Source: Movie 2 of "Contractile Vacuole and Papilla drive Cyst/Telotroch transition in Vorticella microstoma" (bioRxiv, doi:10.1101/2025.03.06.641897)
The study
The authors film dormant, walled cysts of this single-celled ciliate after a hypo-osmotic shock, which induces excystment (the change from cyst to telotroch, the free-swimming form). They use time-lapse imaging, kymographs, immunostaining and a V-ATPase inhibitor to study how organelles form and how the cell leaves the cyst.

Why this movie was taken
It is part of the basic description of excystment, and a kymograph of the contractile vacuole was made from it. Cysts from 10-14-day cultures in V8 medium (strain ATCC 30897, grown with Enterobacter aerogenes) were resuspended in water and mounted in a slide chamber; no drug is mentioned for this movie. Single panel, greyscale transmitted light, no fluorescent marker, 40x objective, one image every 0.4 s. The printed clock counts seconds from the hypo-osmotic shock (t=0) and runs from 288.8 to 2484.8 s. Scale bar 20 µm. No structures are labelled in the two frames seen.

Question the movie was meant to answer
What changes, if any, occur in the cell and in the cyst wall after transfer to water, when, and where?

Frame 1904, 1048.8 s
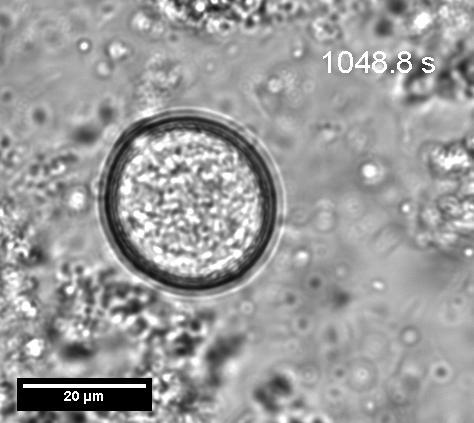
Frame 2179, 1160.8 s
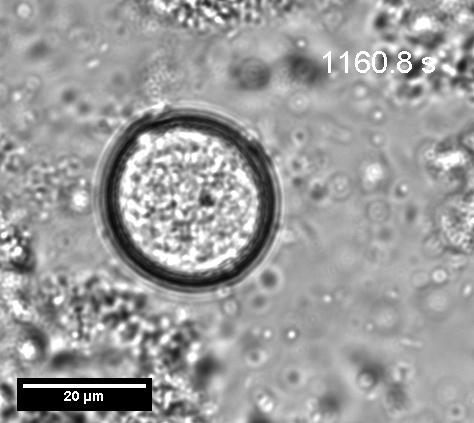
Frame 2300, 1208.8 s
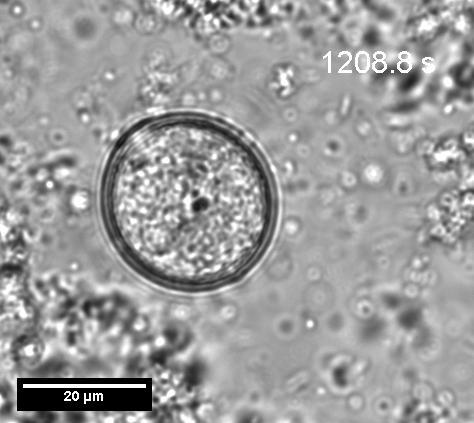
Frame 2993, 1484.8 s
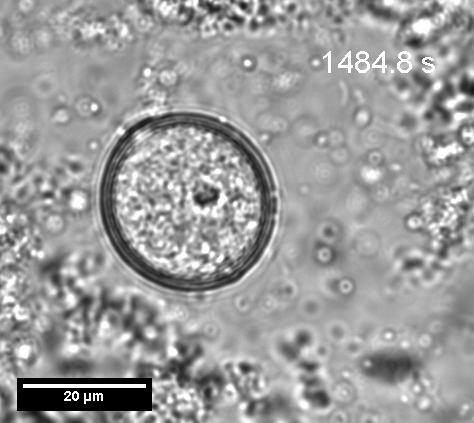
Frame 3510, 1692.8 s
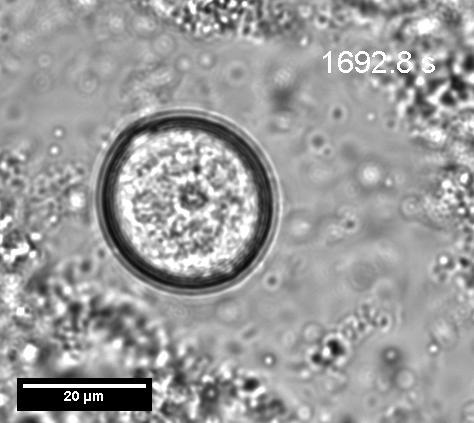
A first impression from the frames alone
Vacuole output climbs more than tenfold and then plateaus, while period and pulse size keep changing in opposite directions. Seen in frames (notes): the period falls from about 190 s to 20 s while full width grows from about 3 to 6 µm. After about 2200 s the period lengthens to 28-32 s while full width rises to about 7 µm. Treating the vacuole as a sphere, output is about 0.2 µm³/s near 1360 s, then 5-6 µm³/s both at the 20 s rhythm and at the slower late rhythm. Inference: fluid collection is rebuilt progressively and then saturates. The discharge trigger changes separately, through a larger threshold volume, a more compliant membrane or more resistance in the outlet. A failing pump would predict falling output during the late slowdown, and output does not fall. The reversal comes only minutes before the wall yields, so it may be an early sign of rising pressure in the cyst.

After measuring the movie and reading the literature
Cyst's water pump slows and swells before hatching
The water-expelling vacuole of a hatching Vorticella cyst beats faster and faster, then slows and swells in the last minutes, as the paper already reports; estimated fluid output stays near its earlier average in this one cyst but dips below its peak, and in a second cyst it clearly falls.

The tests that would decide the cause could not be run: no depth imaging, and no varied osmolarity or pressure. The repeat test for steady output came out against it, in 1 of 1 other cyst that could be measured.

A Vorticella cyst placed in water rebuilds its contractile vacuole, which collects water and expels it. The first reader proposed that output climbs more than tenfold and levels off, while period and size reverse their relation shortly before hatching.

In Movie 2 the rhythm is as described. The first clear interval is 192 s. The period falls to about 20 s by 1800 s, then lengthens to 28-32 s, while diameter grows from about 4 to 6 and then 6.4-7.2 µm. Taken as a sphere, output rises from 0.2-0.3 to about 5 µm³/s. Five late pulses match the 18 fast pulses (ratio 1.00, 0.89-1.13). But they run 13 percent below the five pulses just before slowing, and all eight slow pulses run 18 percent below (p=0.03). At 12 s after discharge the late vacuole is also smaller than just before the slowing (83 against 113 µm³, p=0.008). So the claim that output does not fall holds only against the longer average, and focus drift alone could shift it by about a fifth either way.

The late slowing appears in 3 of 3 movies. Steady output does not. In Movie 1 the period goes from 17.5 to 29.5 s at nearly unchanged diameter, and output falls from 2.8 to 1.8 µm³/s. Late vacuoles there are smaller at each comparable delay, as if refilling began roughly 5 s later (inference). Movie 3 size could not be measured reliably.

The paper already reports the main pattern. Its text gives the fall in frequency over the last 5-10 beats and the largest vacuole just before release. Fig 3 plots this very movie and the mean trend, Fig 5C shows the last beats spreading out, and Supplementary Fig 2 shows the terminal fall in most cysts. What I did not find there is output per unit time.

What is seen is longer filling to a larger volume in one cyst. What is untested is why: outlet rebuilding, membrane growth, threshold or cyst pressure. Slowing precedes the visible bulge, but a shared clock would do the same. Colpoda, whose vacuole stops pulsing and expands until the wall breaks, is a known relative; Dictyostelium mutants with slow discharge show the same trade-off.

Verdict: real, mostly already reported, with an output plateau that is approximate in one cyst and absent in the other.

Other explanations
1. Delayed or weaker refilling: for it, Movie 1 and the Movie 2 fall against the immediately preceding pulses; against it as the whole story in Movie 2, pulse volume rises far beyond the fast epoch. About 30 percent as the main cause in Movie 2; the leading reading in Movie 1.
2. Focus or vertical flattening inflates late diameter: wall focus drifts and correlates with size. The vacuole grows through each late cycle and is not larger at equal delay, which speaks against a simple offset, but depth was not imaged. It cannot explain the period. About 20 percent for most of the widening.
3. Rising cyst pressure delays discharge: timing only. Slowing starts before the visible bulge in Movie 2 (about 2173-2197 s; bulge clear by 2349 s). Movie 1 slows from about frame 1204, bulging by about 1837. Movie 3 slows from about 1468 s, bulging by 1532 s. A shared developmental clock predicts the same. Not tested.
4. Sampling: 4 s spacing; a mean 2 s correction gives 5.76 against 5.62 µm³/s. Unlikely to make the reversal.

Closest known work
Nearest: PMC13731103 (opened), the published version of the source. Same: rise and final fall in frequency, growth in size. Left as new: only output per unit time and filling at equal delay, in two cysts that disagree.
PMC4070682 (opened), Colpoda cucullus: pulsation stops and a non-pulsating vacuole expands until the wall ruptures. Similar in more filling before emergence; differs in that Vorticella keeps pulsing.
PMC7262877 (opened), Dictyostelium copine A mutants: larger, longer-lived, fewer vacuoles, read as impaired discharge. Same size/period trade-off; different cell and cause.
PMC8891572: review, seen only in search results, not opened.

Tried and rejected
Half-maximum blob and ring fit for Movie 3 size: overlays miss the edge; the ring fit gave output 5.55 then 2.22 µm³/s, which would also speak against a plateau, but it is discarded as unreliable. Automatic scale-bar reading for Movies 1 and 3 was wrong; the Movie 1 scale comes from the displayed bar (about 98 px = 20 µm), so absolute volumes there are approximate. I first doubted the 190 s period; the earlier discharge near 1041 s settled it. My earlier statement that late filling equals earlier filling is narrowed: it holds against the whole fast epoch, not against the pulses just before slowing. No duplicate frames in the main movie.

